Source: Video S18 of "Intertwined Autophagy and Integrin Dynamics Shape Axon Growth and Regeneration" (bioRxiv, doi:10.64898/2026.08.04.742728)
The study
The authors culture pieces of dorsal root ganglia from adult mice on laminin for three days, film vesicles in the distal axons and growth cones of living sensory neurons, and test how autophagy and integrin trafficking relate to growth and to regeneration after cutting.

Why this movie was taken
It is part of the live-imaging check of drugs used to manipulate autophagy. The text cites Videos S17-18 together for 3-methyladenine (3-MA); this one is most likely the treated axon (2.5 mM, 3 h) and S17 the untreated control, but the caption does not say so. 3-MA blocks class III PI3-kinases, used in starting autophagosomes. The mice express LC3B tagged with both RFP and EGFP: autophagosomes carry both colours (yellow), autolysosomes only red because acid quenches EGFP. Single panel, red and green merged, distal axon. One frame per second for 2 min (printed clock 0 to 120 s), spinning disk confocal, 63x. Scale bar probably 10 µm, as in the matching figure; its length is not given for the movie.

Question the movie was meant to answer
How many LC3-labelled vesicles are seen in the distal axon under this treatment, of which colour, and how do they behave over two minutes?

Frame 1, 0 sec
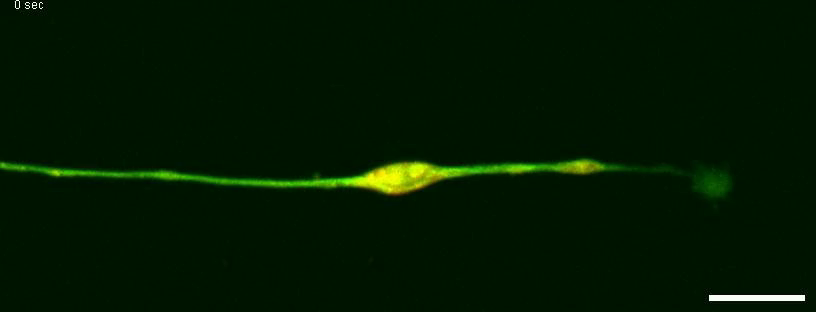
This is the distal axon of an adult mouse sensory neuron growing on laminin, with LC3B carrying both RFP and EGFP. LC3B is normally either dispersed in cytosol or attached by its lipid to autophagosome membranes. In other neurons, autophagosomes form largely near the axon tip, and dynein carries them toward the cell body while they fuse with lysosomes and acidify, quenching EGFP. 3-MA should block the first step by depriving nascent autophagosomes of class III PI3-kinase product. The movie, most likely of a treated axon, asks how many LC3 vesicles remain, of which type, and whether they move.

At the start, EGFP fills the thin shaft almost evenly, suggesting mainly cytosolic LC3B, with only a few faint dual-tagged spots. Both tags concentrate in a large spindle-shaped varicosity, roughly 8 µm long if the bar is 10 µm, and in a smaller one nearer the tip. Brighter dual-signal patches inside the large swelling may be clustered, non-acidified autophagosomes, but its thickness and pooled cytosol could also brighten it. Its RFP-biased margin hints at acidified compartments without resolving single autolysosomes. Beyond the small varicosity, the axon narrows to a faint, rounded ending with little RFP, probably a small or retracted growth cone. One frame cannot show transport or prove a drug effect.

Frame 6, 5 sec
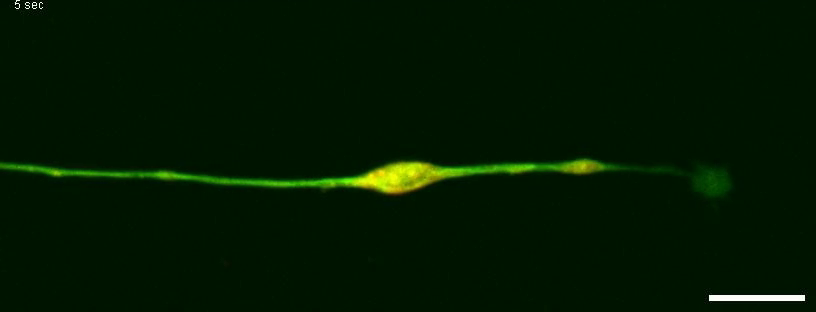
The large varicosity is holding its LC3-positive contents in place, with local rearrangement but no visible export. Its broad dual-tagged patch on the distal side resolves into a compact spot within a few seconds, while the swelling keeps its position and outline. This favours vesicle-like structures over uneven thickness alone, probably non-acidified autophagosomes drifting through the focal plane. Most are too crowded to track, but this distal spot can be followed and stays within about 0.2 µm.

Far back in the shaft, the brightest dual-tagged spot also stays put, while a much fainter one just proximal to it seems to shift about half a micrometre tipward, barely above flicker. In other neurons, dynein-driven autophagosomes often travel at about 0.5 µm/s, so a steady run would cover roughly 2.5 µm here and should be noticeable. The parked spot may be a paused or tethered vesicle, or merely a slight thickening filled with cytosolic LC3B. The small varicosity and the dim ending neither advance nor retract. Five seconds is too short to call transport arrested or to credit 3-MA.

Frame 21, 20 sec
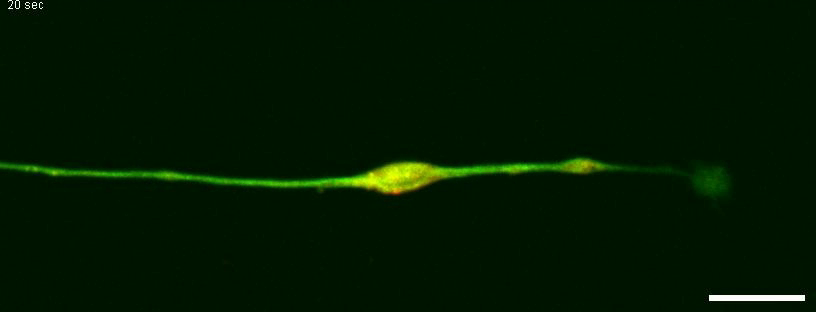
Autophagic transport is alive in this axon: far back in the shaft, roughly 35 µm behind the large varicosity, a dual-tagged spot darts toward the cell body at 13–17 s. It separates from a parked bright spot and covers about 2.4 µm in 4 s, fastest in the first two seconds. It then reverses and creeps tipward beside a fainter companion until 20 s. These spots carry far more RFP relative to EGFP than the surrounding cytosol, as LC3-coated vesicles would, so they are probably autophagosomes rather than thickenings. A burst at 0.5–1 µm/s followed by slow return suggests dynein and an opposing motor, probably kinesin, taking turns. The parked spot and another shaft spot nearer the swelling barely shift, so the axon itself is not sliding.

The large varicosity keeps its load. The RFP-biased margin sharpens from about 8 s into a compact spot, distinct by 18 s, which fits an autolysosome parked at the cortex. It probably moved into focus, though continuing acidification could also quench its EGFP. A compact dual-tagged spot in the distal half drifts about half a micrometre proximally. Just proximal to the swelling, a short side protrusion containing LC3 reporter shifts under a micrometre toward the cell body, perhaps a filopodium.

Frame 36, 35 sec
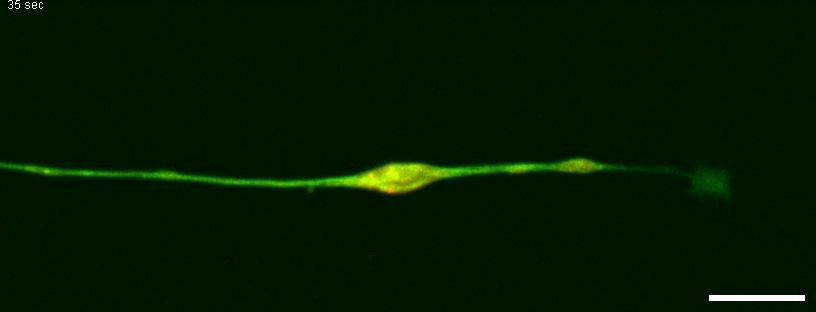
Vesicles in the far-back shaft are shuttling in both directions, while the large varicosity only rearranges its store. One dual-tagged spot, perhaps with a companion, continues tipward about a micrometre to reach the parked bright spot by 25 s, jumps back over a micrometre by 27 s, returns, and darts proximally again by about 1.4 µm between 29 and 31 s. At roughly 0.7 µm/s that last burst is within the range of motor-driven transport, but each run reverses or stops within seconds. The bright spot itself now leaves its place, creeping about 0.8 µm proximally. Another shaft spot nearer the swelling stays fixed, so motors on individual organelles explain this better than sliding of the whole axon.

In the large varicosity, a compact dual-tagged spot drifts almost a micrometre from the distal half to the brighter patch at the centre. The RFP-rich spot slides about half a micrometre proximally along the swelling's edge and keeps its RFP bias, supporting a retained acidified compartment. The side protrusion shifts about a micrometre toward the cell body, mostly at 25–28 s. The rounded ending becomes more angular with short corner projections, probably from actin remodelling, without advancing. None of this isolates a 3-MA effect.

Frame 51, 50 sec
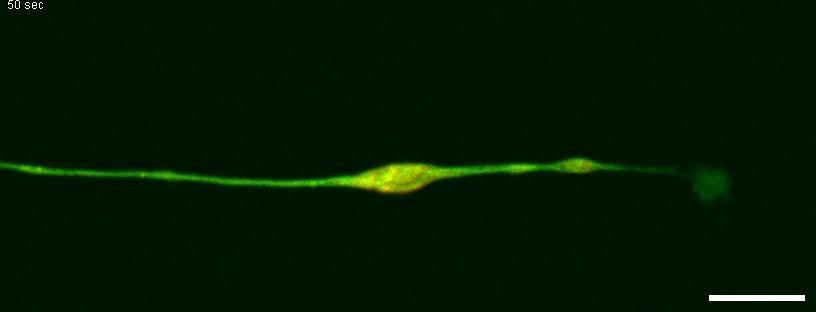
The large varicosity still retains its LC3 load, and its interior looks ordered. A dual-tagged patch near its centre and a curved, LC3-poor strip through its distal half both persist. The strip may be a mitochondrion or cytoskeletal bundle excluding the reporter. The RFP-rich compartment shifts about half a micrometre proximally and slightly inward by 40–42 s, then stays put. This is probably local repositioning of a retained autolysosome; its less RFP-dominated look may only reflect overlap with dual-tagged material.

In the far-back shaft, the long excursions give way to confinement. The bright dual-tagged spot creeps another 0.7 µm proximally, mostly by 44 s, and then slows. The spot ahead of it on the cell-body side only jiggles by a few tenths of a micrometre. Both could be held by a shared obstacle or by opposing motors in balance.

The side protrusion is mostly gone by 38–40 s, and a similar one shows on the opposite side of the shaft at 41–44 s, then fades. A filopodium swinging around the axon, or a new one forming, fits better than a stable bud. The terminal changes from squarish to tapered on one side with a faint extension, still without advancing.

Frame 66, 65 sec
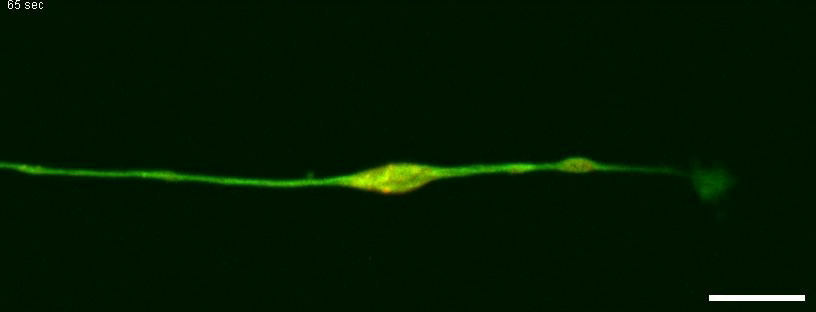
The large varicosity is still acting as a holding site for LC3-positive organelles, and its acidified compartment stays parked. The RFP-rich spot keeps one place on the swelling's edge for all 15 s and looks more RFP-dominated around 58–62 s. This supports my overlap explanation: it is probably an autolysosome periodically covered by dual-tagged material. A second, weaker spot persists in the proximal half, perhaps another retained vesicle. The central dual-tagged patch and the LC3-poor strip also persist, though the patch has blurred by 65 s. The swelling's proximal shoulder meanwhile extends about half a micrometre toward the cell body, so its contents may be spreading that way.

Far back in the shaft, the two dual-tagged spots now sit about a micrometre apart. The distal one dims and loses its compact shape after about 57 s, while the proximal one brightens, as if material were collecting in one small stretch of axon. Neither makes a run.

The side protrusion shows on one side of the shaft at 52–55 s, is gone by 58 s, and reappears on the opposite side by 60 s. Repeated switching at nearly the same site favours one swinging filopodium over separate new ones. The terminal becomes more triangular, with a small forward point, consistent with local actin remodelling without real advance.

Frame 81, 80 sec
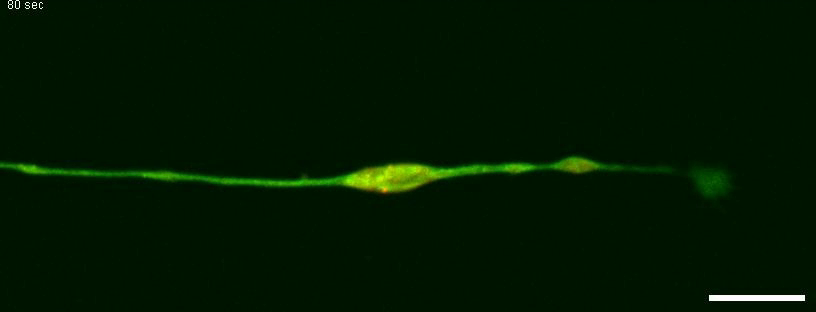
The large varicosity goes on storing its LC3 organelles, and the acidified compartment keeps its place at the cortex. The RFP-rich spot becomes more compact and stands out more against its surroundings from about 72 s, while shifting only 0.3–0.4 µm proximally. Less overlap with dual-tagged material or better focus probably explains this, although further EGFP quenching is possible. By 78–80 s the LC3-poor strip in the distal half is again clearly outlined, which supports a persistent structure that excludes the reporter, such as a mitochondrion. The swelling's proximal shoulder creeps on toward the cell body by a few tenths of a micrometre.

The far-back shaft shows no run in this interval. Its two dual-tagged spots stay about a micrometre apart, jiggling slightly within a locally thicker stretch, so the earlier shuttling has paused.

The side protrusion fades by 70 s, returns on the same side at 72 s, then remains as a short stub slightly nearer the cell body. This fits a filopodium shortening or tilting out of focus, so swinging around the axon is less certain than I suggested. The terminal loses its forward point and rounds up without advancing. The likely 3-MA treatment cannot be credited without the control.

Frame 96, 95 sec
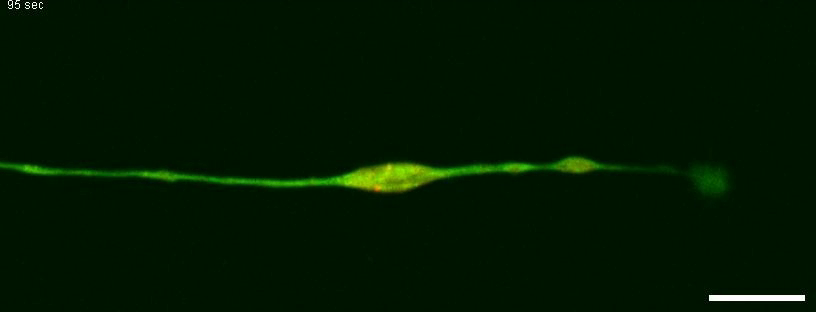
The acidified compartment in the large varicosity now slips along the cortex toward the cell body. The RFP-rich spot slides about 0.6 µm, mostly between 82 and 88 s, and then largely holds its new place. The central dual-tagged patch and a weaker RFP-biased spot in the proximal half stay put, so the organelle itself is moving, not the whole axon. A probable autolysosome that pauses and then slips fits brief dynein pulls against crowding or a weak tether, although local cytoplasmic flow could also carry it. At roughly 0.1 µm/s it is far slower than the earlier bursts in the shaft, and it does not leave the swelling.

The pair of dual-tagged spots far back in the shaft stays parked, about a micrometre or less apart. The side protrusion fades and returns within seconds, then is barely visible by 95 s, as a filopodium tilting through focus or withdrawing would be. The terminal rounds slightly without advancing. 3-MA mainly blocks autophagosome formation, so a preexisting autolysosome moving does not test the drug.

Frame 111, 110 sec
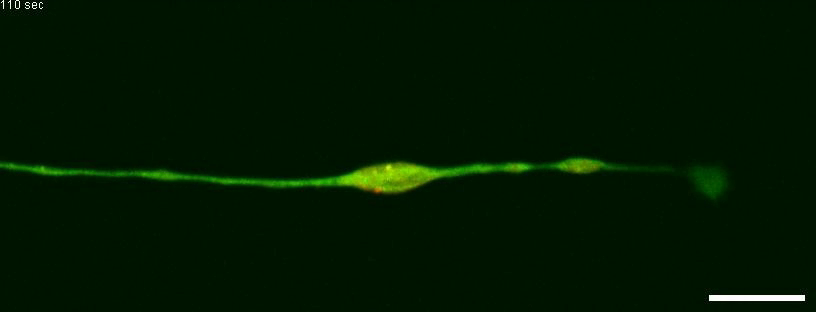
The far-back shaft resumes transport: the pair of dual-tagged spots splits, and the proximal one darts about 1.5 µm toward the cell body between 97 and 101 s. Half a micrometre or more of tipward rebound follows by 104 s before it settles near its most proximal point by 109–110 s. The material left behind spreads roughly half a micrometre the other way. Opposite movements a micrometre apart point to motors on separate organelles, again in a short burst rather than a sustained run.

In the large varicosity, the probable autolysosome has stopped: the RFP-rich spot holds its new place for all 15 s, so the earlier slip was a brief episode, not the start of export. On the opposite edge, a compact dual-tagged spot also stays put, the best candidate in the swelling for a single non-acidified autophagosome. Two LC3 compartments at different stages thus sit parked a few micrometres apart, probably both held by tethering or crowding.

The side protrusion shows on one side of the shaft at 98–100 s, is gone by 102 s, then appears on the opposite side at 105–108 s. This revives the swinging filopodium, though two separate ones remain possible. The small varicosity lengthens by about half a micrometre tipward, perhaps from shifting cytoplasm. The terminal tapers to one side without advancing.

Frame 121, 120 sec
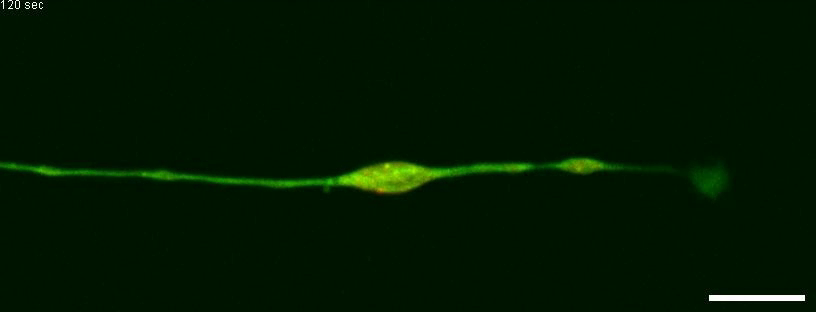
The large varicosity ends the movie still holding both LC3 compartments at its cortex. The dual-tagged spot, probably one non-acidified autophagosome, does not move. The RFP-rich spot stays within about 0.3 µm of its place, so the probable autolysosome has not resumed its slip toward the cell body. It looks flatter and less distinct, more likely from focus, overlap or steady RFP bleaching than from lost acidity. Far back in the shaft, the vesicle that darted proximally stays parked, now faint, and the thicker stretch it left also holds. The side protrusion is absent at 110–113 s, then appears by 115 s on the autolysosome's side and persists to 120 s as a short, knobbed stub, as a small, dynamic filopodium would. The terminal squares off slightly without advancing.

Over two minutes, this axon shows one convincing RFP-rich compartment, a good dual-tagged candidate on the opposite edge, other crowded dual-tagged patches, and two or three dual-tagged spots far back that shuttle in bursts of 1–2.5 µm without a sustained run. Few vesicles would fit 3-MA blocking autophagosome formation, but dispersed LC3B could hide dim ones. Short bursts show that motors still work; they say nothing about formation. Both readings need the control and more axons.

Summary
In this distal sensory axon, LC3B tagged with RFP and EGFP is dispersed in cytosol and concentrated on vesicles; acidification after lysosome fusion would leave only RFP. A large varicosity holds most LC3-rich material, as if storing organelles rather than passing them on. An RFP-rich spot, probably an autolysosome, sharpens at its cortex from about 8 s, creeps proximally, slips about 0.6 µm at 82–88 s, then stops. A compact dual-tagged spot crosses from the distal half to the central patch by about 35 s, and another, probably an autophagosome, stays parked on the opposite edge. No vesicle visibly leaves the swelling.

Transport is visible roughly 35 µm farther back, where two or three dual-tagged spots shuttle both ways. One darts 2.4 µm toward the cell body at 13–17 s, another burst covers about 1.4 µm at 29–31 s, and a third about 1.5 µm at 97–101 s. Each stops or reverses within seconds. The swelling's proximal shoulder extends nearly 2 µm toward the cell body by 90 s. A probable filopodium comes and goes nearby, and the terminal remodels without advancing.

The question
Partly. I can identify one convincing RFP-rich compartment (20, 65, 95 s), one good parked dual-tagged candidate in the swelling (95, 120 s), and two or three dual-tagged spots in the far shaft (10, 20, 35 s). Other patches in the large varicosity are too crowded to count. Vesicles in the swelling stay or creep; those in the shaft alternate pauses with bursts at 0.5–1 µm/s. None travels the net 5 µm that one axonal autophagy study required for directed transport (PMC9768381).

The companion movie S17, probably the control, shows more compact RFP-rich spots and an RFP-rich vesicle running well over 5 µm from the growth cone. That fits fewer or less processive vesicles here, but it is one axon against one, and both treatments are inferred. No formation event was seen, and dispersed LC3B could hide dim vesicles. RFP also bleaches faster than EGFP (about 40% against 18% in the swelling), so late loss of RFP bias is not loss of acidity.

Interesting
1. The large varicosity has roughly 2.5 times the RFP-to-EGFP ratio of the shaft (0 s). It could collect acidified vesicles or acid-resistant RFP; display scaling could contribute. High confidence in the pattern, low in its cause. Add a lysosome marker, and neutralise acidity with bafilomycin to see whether EGFP recovers.

2. The shaft spots reverse repeatedly and meet a parked spot before separating again (13–31, 97–104 s), while another shaft spot stays fixed. This could be dynein and kinesin competing, or an obstacle that holds vesicles. High confidence in the movement, low in the cause. Image microtubules and LC3 together at faster rates, with and without dynein inhibition and 3-MA.

3. The protrusion recurs just proximal to the varicosity, sometimes on opposite sides (0, 20, 65, 120 s). This could be one swinging filopodium or a local hot spot of actin assembly, possibly an early branch site. High confidence that it recurs, low on which. Image F-actin and membrane in three dimensions for longer, with and without Arp2/3 inhibition.

